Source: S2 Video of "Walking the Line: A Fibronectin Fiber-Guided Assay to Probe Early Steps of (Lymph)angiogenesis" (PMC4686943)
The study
The authors grow endothelial cells to confluence on gelatin-covered microcarrier beads, place the beads on single, manually pulled fibronectin fibers lying on a transparent silicone sheet, and film what the cells do. They compare lymphatic endothelial cells with human umbilical vein endothelial cells (HUVEC), with and without VEGF-A or VEGF-C.

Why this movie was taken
It is one of the HUVEC examples, made to compare this cell type with lymphatic endothelial cells in the same assay. Single panel, phase contrast, 10x objective; cells and fiber are unlabelled, so there are no colour markers. Beads were incubated with fibers for 6 h before filming. At each time point four z-planes were taken and the best focused one was kept. The growth factor condition of this clip is not stated. The printed timer (hours:minutes) runs from 00:00 to 03:15 over 14 frames, so about 15 min per frame if evenly spaced, although the methods state 10 min. Scale bar 50 µm.

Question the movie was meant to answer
What do HUVEC on a bead do where it meets a fibronectin fiber, and how do any cells that leave move relative to the fiber, the bead and each other?

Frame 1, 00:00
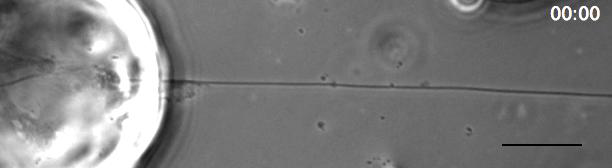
HUVEC, endothelial cells from the umbilical vein, form a confluent layer on a gelatin-coated bead, standing in for a quiescent vessel wall, and the single fibronectin fiber offers that layer one adhesive path outward. Endothelial cells bind fibronectin mainly through integrins such as α5β1 and αvβ3. In other settings, these contacts couple to actin: Rac- and Arp2/3-driven protrusion advances the front while myosin II pulls the body along. VE-cadherin junctions meanwhile hold neighbours together, so a cell leaving the bead must either loosen those contacts or draw followers with it. A fiber only a few micrometres wide or less should confine protrusion to one axis, and the assay asks whether cells exit, in which direction they move and whether they stay connected.

After the 6 h of prior contact, the system appears to be at the very start of exit. A small granular, low-contrast patch flanks the fiber just outside the bead and reaches roughly 20 µm along it, probably the leading protrusion of a HUVEC still anchored on the bead, although deposited debris is possible. Beyond it the fiber is bare apart from small specks, with no cell body on it. The bead's strong refraction hides individual cell borders, so confluence cannot be checked here.

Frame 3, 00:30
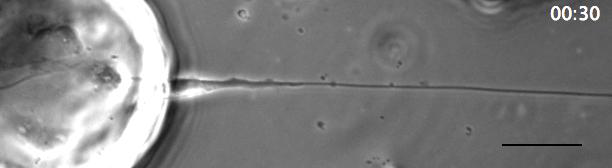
A HUVEC is now moving out of the bead layer onto the fiber, protrusion first and bulk second. By 00:15 its thin, low-contrast extension reaches roughly 45 µm from the bead. By 00:30 the tip is about 80 µm out, and a thick, strongly refractile wedge fills the base, suggesting that cytoplasm, perhaps with the cell body, is following. The tip therefore advances about 2 µm/min, faster than the well under 1 µm/min typical of whole HUVEC on flat substrates, so this is probably mostly protrusion and elongation.

The granular patch beside the fiber is replaced by this tapering process, which favours an early protrusion over debris. Lateral spread is now limited mainly to the base, as expected if integrin adhesions on fibronectin stabilise actin-driven extension along one axis. Myosin II contraction probably helps draw the body forward. The base still meets the bead, so detachment has not occurred, and contact with neighbours cannot be judged.

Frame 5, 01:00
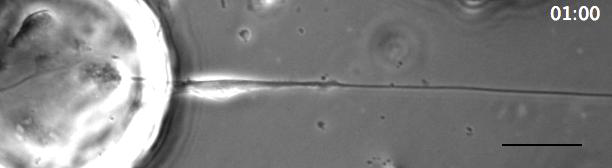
The HUVEC is now moving its body off the bead as well as extending. Its thickest, most refractile part shifts from the bead margin to about 30 µm along the fiber, turning the broad-based wedge into a spindle with a narrowed rear. Rear adhesions are probably loosening while myosin II contraction pulls cytoplasm, and likely the nucleus, toward the forward fibronectin contacts. A thin strand still reaches the bead, so the cell has not clearly detached; it could be a retraction fiber or a remaining junction with a neighbour.

The leading process reaches about 100 µm, near small deposits that make its end uncertain. Tip advance has slowed to under 1 µm/min, close to the body's pace, suggesting a shift from elongation toward translocation. At 00:45 a ruffled lobe projects roughly 10 µm off the fiber, but it is gone by 01:00. It was probably an exploratory lamellipodium that withdrew for lack of adhesion to the silicone, though passing debris is possible. No second cell is distinguishable.

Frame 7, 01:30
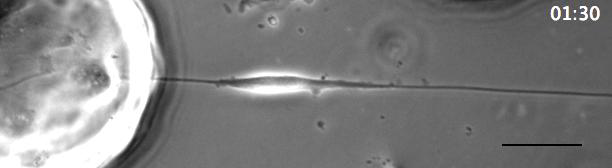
The HUVEC has now completed its exit and is travelling as a single, spindle-shaped cell. By 01:15 a gap of about 20 µm separates its tapered rear from the bead, and by 01:30 the gap is nearly 40 µm. Only a line about as thin as the bare fiber spans it, so the strand I noted at 01:00 was probably mostly the fiber itself, though a fine membrane tether could be hidden along it. Its junctions with neighbours have therefore probably let go, and no follower emerges.

The bulk advances roughly 35 µm in 30 min, at about the tip's pace, confirming the shift to translocation: front adhesion and rear release are probably now balanced. The cell also slims after 01:15 and pushes a small new lobe off the fiber behind its leading process, beyond its earlier outline, so it still probes sideways.

The bead contributes about 10 µm to the gap by shifting backward, more before 01:15 than after. Lost tension after detachment might explain this, but traction from other cells or passive rolling could too.

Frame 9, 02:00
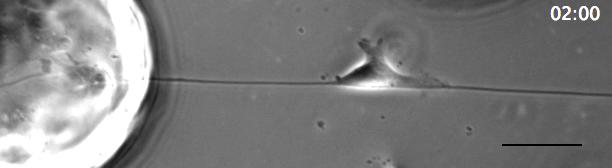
The HUVEC changes from a spindle into a shorter, three-pointed cell, still pulling its rear forward while it protrudes sideways off the fiber. The rear advances about 30 µm by 01:45 and a further 45 µm by 02:00, while the leading tip gains only about 20 and then 15 µm, so the cell shortens from roughly 110 to 70 µm. The balance of front and rear I proposed at 01:30 is therefore temporary: rear adhesions probably let go quickly, and myosin II contraction shortens the cell.

At 01:45 a thin, ruffled veil, probably an actin-driven lamellipodium, spreads beside the front half; by 02:00 a forked arm reaches nearly 30 µm from the fiber. The inward-curved edges on either side suggest tension, so the arm may be gripping the silicone, perhaps through adsorbed protein, although a raised, retracting protrusion is also possible.

The cell is now about 115 µm from the bead, leaving bare fiber behind, with no follower visible.

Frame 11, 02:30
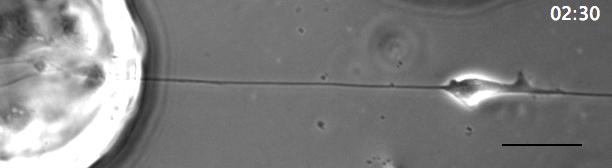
The HUVEC resolves the competition between its side arm and the fiber in favour of the fiber, and travels on as a compact single cell. By 02:15 the body has advanced about 30 µm, yet the forked arm's end has stayed within roughly 10 µm of its earlier place, so the arm now slants backward. This favours the adhesive grip on the silicone that I suggested at 02:00 over a raised protrusion. By 02:30 the arm is gone; its adhesions probably yielded to myosin II tension, and a small knob at the rear may be its remnant.

The body advances almost as far again by 02:30, about 2 µm/min overall and nearly twice its pace up to 01:30. The thin leading process keeps pace, so this is translocation rather than elongation. A new spike, about 10 µm off the fiber near the front, suggests continued lateral probing. The cell is now roughly 190 µm from the bead, still without a visible follower.

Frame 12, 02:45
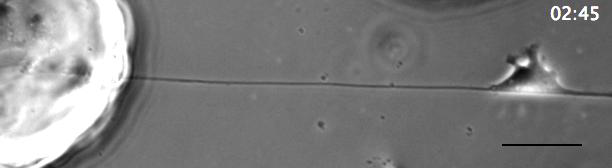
The HUVEC spreads sideways again while continuing along the fiber: its compact spindle becomes a triangle that grips the fiber along its base and reaches about 28 µm off it. The spike seen at 02:30 lay close to this site, so it probably seeded the new arm. The ragged, lobed apex suggests active actin-driven ruffling, and the inward-curved flanks suggest myosin II tension between contacts at the apex and on the fiber, although a raised protrusion remains possible.

The rear advances nearly 30 µm. The thick body covers less than 50 µm of fiber, but the strand ahead of it is thicker and darker than bare fiber all the way to the field edge, so a thin leading process probably runs out of view. Its front would then have gained at least 28 µm since 02:30, leaving the whole cell at least 75 µm long. Lateral spreading therefore need not stop extension along the fibronectin: the arm and the leading process seem to be active together.

The bead shifts back a further 8 µm or so, long after the cell left, which weakens lost tension as the explanation and favours rolling or traction by cells still on it. No follower emerges onto the fiber.

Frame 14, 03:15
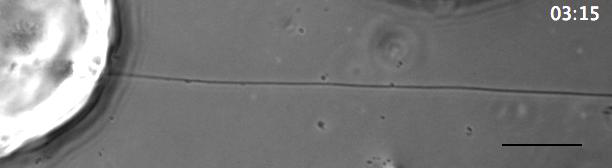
The HUVEC resolves its second side arm as it did the first, then continues outward along the fibronectin until it leaves the field. By 03:00 the visible part of the cell is a slim spindle again, with its rear and its thick body both about 30 µm further on; its front lies beyond the field and cannot be followed. Adhesions under the arm probably yielded to myosin II tension while integrin contacts on the fiber kept guiding protrusion. A ragged lobe about 15 µm off the fiber at the field edge, on the same side as both earlier arms, suggests that sideways probing has already resumed.

By 03:15 the rear has moved at least 40 µm more, nearly 3 µm/min or faster, if the cell is still crawling; detachment cannot be excluded. A small dark fragment on the other side of the fiber at the field edge could be a side protrusion or debris.

The bead backs away another 15 µm while specks on the fiber stay put, so it moves relative to the fiber rather than dragging it; traction by remaining cells or rolling remains possible. The fiber is bare again: one HUVEC has left alone, with no reversal at this sampling, and no follower has appeared.

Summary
HUVEC on the bead model a vessel lining, and the fibronectin fiber offers an adhesive exit route. Known integrin-actin mechanisms probably drive this exit: adhesions stabilise protrusion along the fiber, and myosin II pulls the body after it. At 00:00 only a small patch, probably an early protrusion, flanks the fiber. By 00:30 one cell has extended a tip about 80 µm from the bead; by 01:00 its bulk has followed, and by 01:15 its rear has cleared the bead. It then migrates alone, its rear about 115 µm out at 02:00 and 190 µm at 02:30. Twice, at 02:00 and 02:45, it spreads an arm nearly 30 µm off the fiber, then returns to a spindle by 02:30 and 03:00. It shortens during the first episode, but its leading end keeps moving along the fiber in both. This suggests competition between lateral adhesion and fiber guidance, which the fiber wins. The cell is gone from the visible fiber by 03:15, probably by crawling out of the field.

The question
The movie answers partly. It shows clearly that a HUVEC can leave the bead where it meets the fiber (00:15 to 01:15), detach, and move outward along it as a single cell with no reversal at 15 min sampling (01:15 to 03:00). Side arms at 02:00 and 02:45, and a further lobe at 03:00, show imperfect confinement, but the body stays on the fiber. No follower appears by 03:15, so there is no chain or sprout here. Interaction between migrating cells cannot be judged from one cell, and bead refraction hides its original junctions. With one event, an unstated growth factor condition and no lymphatic cells, the movie gives neither frequencies nor a comparison between cell types.

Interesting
First, side arms and extension along the fiber coexist. At 02:00 the front still gains 15 to 20 µm while the rear catches up and the cell shortens; at 02:45 a thin process probably already reaches the field edge, at least 28 µm beyond the 02:30 tip. The arms may reflect protrusion that the fiber confines poorly rather than a switch away from it. With only two episodes this is a guess. Faster imaging of actin and paxillin, with mild ROCK or Rac inhibition, could test it.

Second, the cell speeds up after leaving, from about 1.2 µm/min (01:00 to 01:30) to about 2 µm/min or more from 01:45 onward, well after its rear has cleared the bead by 01:15. HUVEC on flat fibronectin average about 0.4 µm/min [PMC6779758], and other cell types also move faster on thin fibronectin lanes [PMC11062138]. Release from neighbours could free it after a delay, or the fiber could vary along its length. I am moderately confident of the trend, but not its cause. VE-cadherin blockade, isolated cells and fiber-width measurements would separate these.

Third, the bead retreats by about 40 µm between 01:00 and 03:15, about half of it after 02:30, long after separation. Remaining cells may pull it, or it may roll. The motion is certain, its origin is not. Cell-free beads, blebbistatin and traction imaging on a compliant substrate would help.

